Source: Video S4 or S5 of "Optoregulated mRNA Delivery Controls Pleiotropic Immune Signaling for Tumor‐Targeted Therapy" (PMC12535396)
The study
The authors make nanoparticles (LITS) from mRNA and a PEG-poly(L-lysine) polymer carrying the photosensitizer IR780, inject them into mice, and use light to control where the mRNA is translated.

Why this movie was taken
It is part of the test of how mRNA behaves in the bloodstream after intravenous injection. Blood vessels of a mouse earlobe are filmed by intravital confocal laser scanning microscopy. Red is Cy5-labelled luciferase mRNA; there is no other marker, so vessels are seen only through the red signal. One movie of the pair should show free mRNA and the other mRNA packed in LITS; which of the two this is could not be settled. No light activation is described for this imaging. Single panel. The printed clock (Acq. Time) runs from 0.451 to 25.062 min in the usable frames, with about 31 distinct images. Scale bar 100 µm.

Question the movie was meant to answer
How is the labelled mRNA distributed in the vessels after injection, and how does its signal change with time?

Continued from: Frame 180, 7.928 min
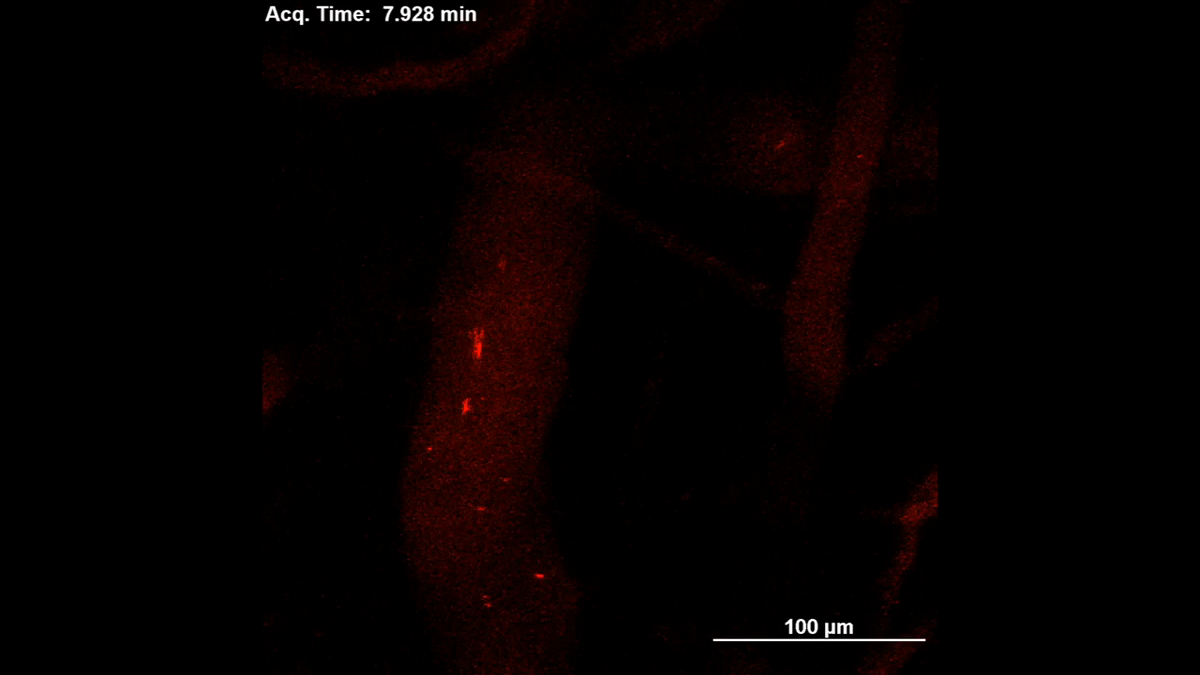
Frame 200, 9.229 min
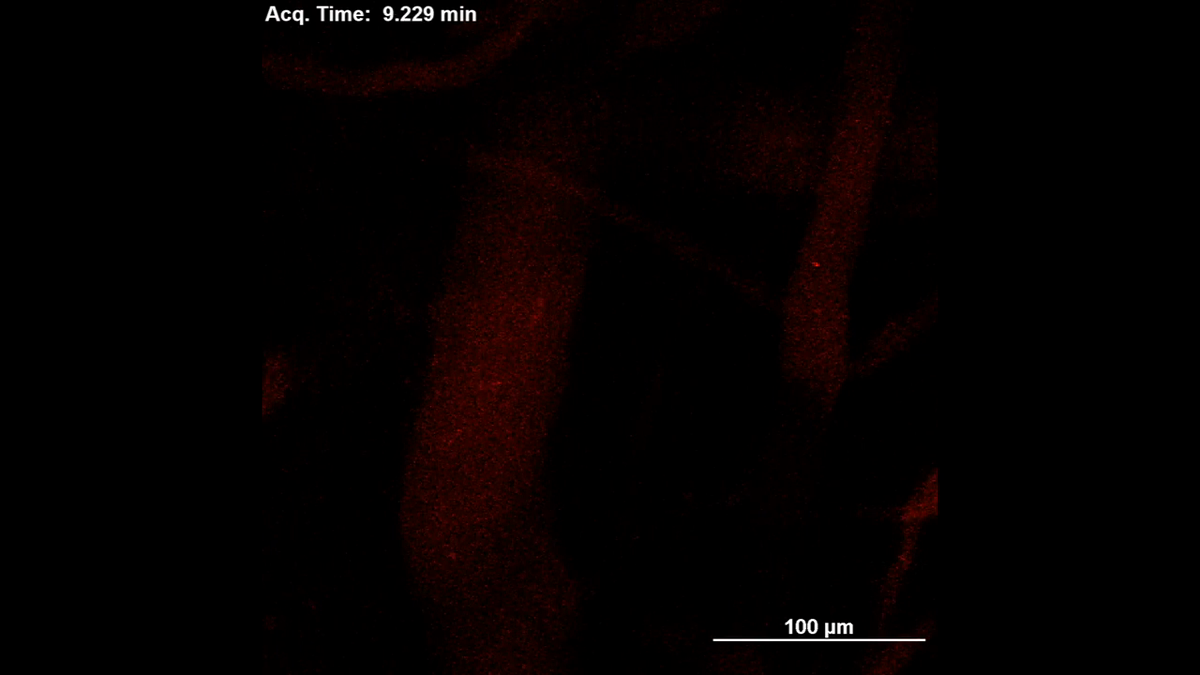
The burst of Cy5-bearing particles has passed, and the ear's blood again carries mostly dissolved or finely dispersed label. Both large venular bodies were gone within about 23 s and did not return. The venule now shows only faint specks and the arteriole one small spot, so the burst left no lasting deposit in view. It was probably a brief group of aggregates or label-carrying cells, and my idea of an increasingly visible particulate fraction is not supported here.

One venular spot did reappear about 23 s later where a close pair had been, then vanished by about 47 s. It may have been held briefly at the wall above or below the focal plane, or a second particle may have passed there.

Plasma label keeps falling, by about 15% in the venule and 7% in the arteriole over 78 s. In fractional terms this is a little slower than at 4-6 min and far slower than at 2-3 min, so clearance is easing but has not stopped; the two vessels differ by about as much as single images flicker. The small angular vessel barely changes, though it flickers by about a tenth within the interval. The dermis shows no spreading label.

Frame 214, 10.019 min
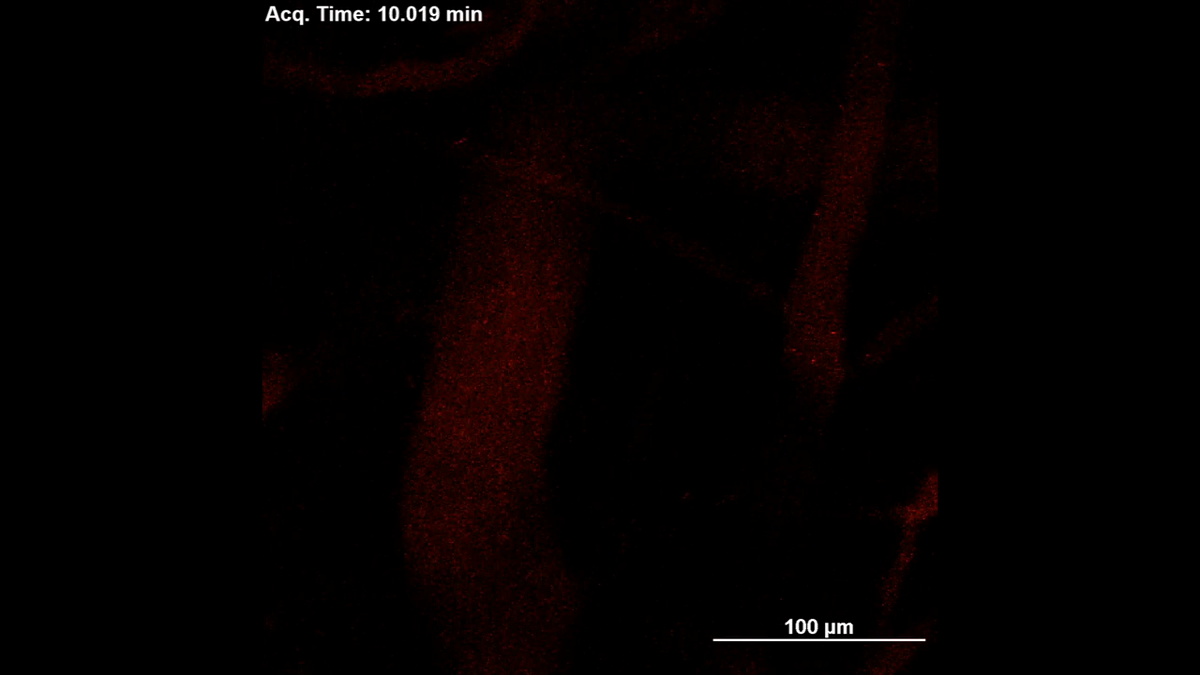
The blood is in a slow clearance phase, with a sparse traffic of Cy5-bearing particles on top of the fading plasma label. Over about 47 s, the venule dims by about 5% and the arteriole by about 17%. Since both share the same blood, the mismatch is probably flicker; over the last two minutes they lost similar amounts, 20% and 23%. Remaining label is therefore leaving the circulation several times more slowly than in the first minutes.

About 23 s into the interval, the venule carried three distinct bodies, the largest about 5 µm long. All have gone, and several small specks now lie in the arteriole, mostly near its branch point. One short streak sits just past the venule's upper flank, in line with the thin branch, so that branch probably continues there out of focus.

Particles in supply and drainage at different moments suggest intermittent recirculation, so my "brief group" at 9.229 min was too narrow. Aggregates and label-carrying cells remain indistinguishable. The small angular vessel changes little, and the dermis shows no spreading label.

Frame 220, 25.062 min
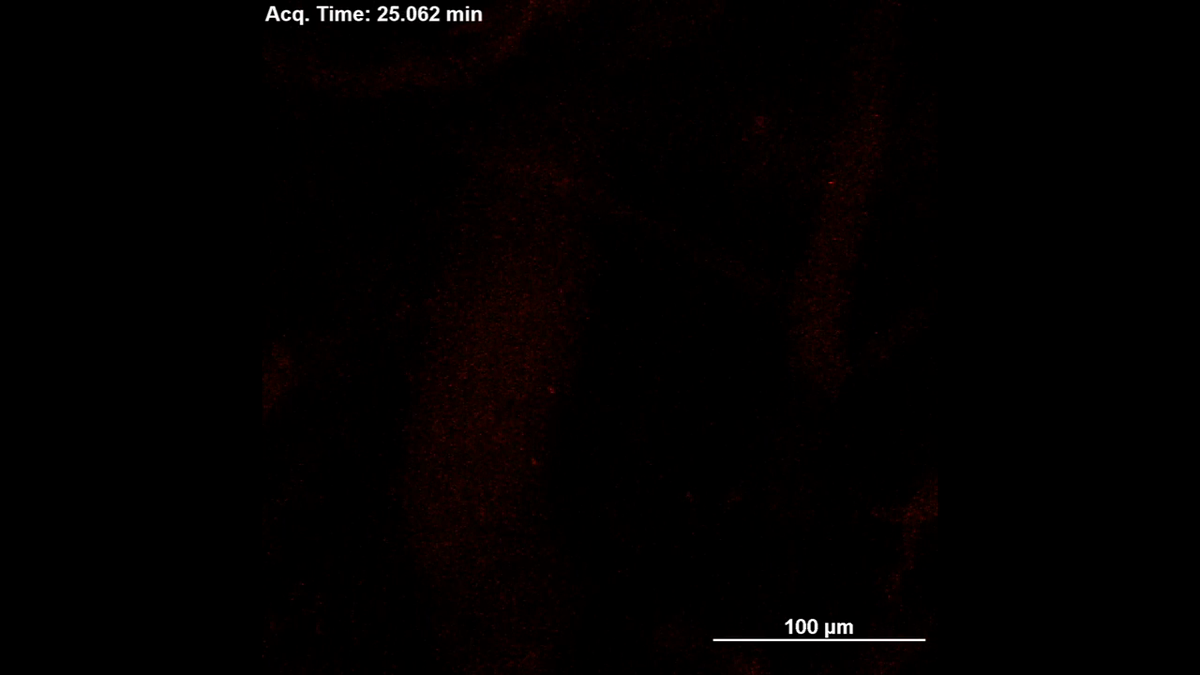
The ear's blood has lost more than half of its remaining Cy5 over 15 min, yet a low level still circulates. The venule and arteriole have dimmed by about 57% and 55% but remain filled with near-unchanged outlines, so loss from plasma explains the fall better than a large focus shift. The drop is small per minute beside the early phase, about 5% per minute if steady, which these endpoints cannot show. Because the mRNA was injected without a carrier, the residue is probably labelled fragments, released dye, or label bound to blood proteins or cells; Cy5 cannot show whether any mRNA is intact.

Two bodies about 3 µm across now lie along the venule's arteriole-facing wall. They may be adherent aggregates or cells, or passers-by.

The small angular vessel has lost about 60%, as much as the main vessels, so its slower early fading left no lasting selective deposit. The small vessel on the venule's other side lost least, about 45%.

The faint specks between the vessels are unchanged since before the label arrived, which supports autofluorescence. No halo suggests leakage, although weak leakage could hide in the noise.

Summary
Blood carries naked Cy5-labelled mRNA through the ear while dilution, nucleases and clearing organs probably reduce its level. The movie's title identifies it as the mRNA injected without LITS. At 0.060 min the field is dark. By 0.451 min label fills a narrow trunk, probably an arteriole, and its side branches. By 0.854 min it has also filled a vessel about 60-65 µm wide, probably a venule. By 1.392 min the arteriole has dimmed while the venule has brightened; the venule dims by 1.919 min. This lagged rise and fall fits a concentrated first pass through the capillary bed; in mouse ear skin a dextran bolus fills arterioles, capillaries and venules in that order [PMC6048163]. From about 1.9 min supply and drainage fade together, and ever more slowly. By 4 min mixing should be nearly complete, so removal probably dominates, through renal loss of cleaved fragments or uptake by liver and spleen. Cy5-bearing particles pass intermittently, most conspicuously at 5.315 and 7.928 min. Two thin vessels become visible late, by 4.788 and 6.625 min. At 25.062 min plasma signal is weak but the main vessels remain outlined. The endothelium shows no visible leak.

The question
The movie largely answers it for the label. Cy5 is spread finely through the lumen, without an obvious wall coating or spreading tissue signal, and discrete bright particles join it at times. The signal is absent at 0.060 min and peaks between 0.854 and 1.392 min, where the main vessels partly saturate. From 1.919 to 10.019 min venule and arteriole both lose about 75%; the apparent half-life lengthens from about 2 min at 2-3 min to about 12 min between 10 and 25 min, when they lose a further 55-57%. In the companion LITS movie the wide vessel loses about half between 1.7 and 10 min and only about 14% from then to 25 min. The carrier therefore seems to keep label in blood longer, though this is one movie of each kind. The gap between 10 and 25 min hides the late time course, and Cy5 cannot show whether mRNA is intact.

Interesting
1. Bright particles pass in bursts. At 7.928 min the venule carries roughly eight spots, and both large bodies are gone within 23 s. The LITS movie shows almost none by the same criterion, so they belong to this free-mRNA injection and are not clumped nanoparticles. They could be leukocytes or platelets carrying label, or mRNA bound to blood proteins. Passage is fairly certain; identity is not. Labelling leukocytes and platelets during faster imaging would test this.

2. Small vessels lose label more slowly than the main ones up to 10 min: about 48% in the angular vessel beyond the arteriole, 55% in a small vessel on the venule's other side and 64% in the curved vessel, against 75%. The angular vessel filled as early as the arteriole's peak and was dark before injection, so autofluorescence is excluded, and from 10 to 25 min it falls as fast as the venule. Slow washout or temporary wall binding could explain this. A flow tracer and an endothelial marker would separate them.

3. Arteriole and venule exchange brightness with a lag before 2 min, so the dose itself may report capillary transit. The LITS movie shows the same order, but the vessel identities are inferred. With images every 24 to 32 s, and an unknown injection profile, transit time is not measurable. Line scans of a co-injected inert dextran, with smooth-muscle labelling, would test it.

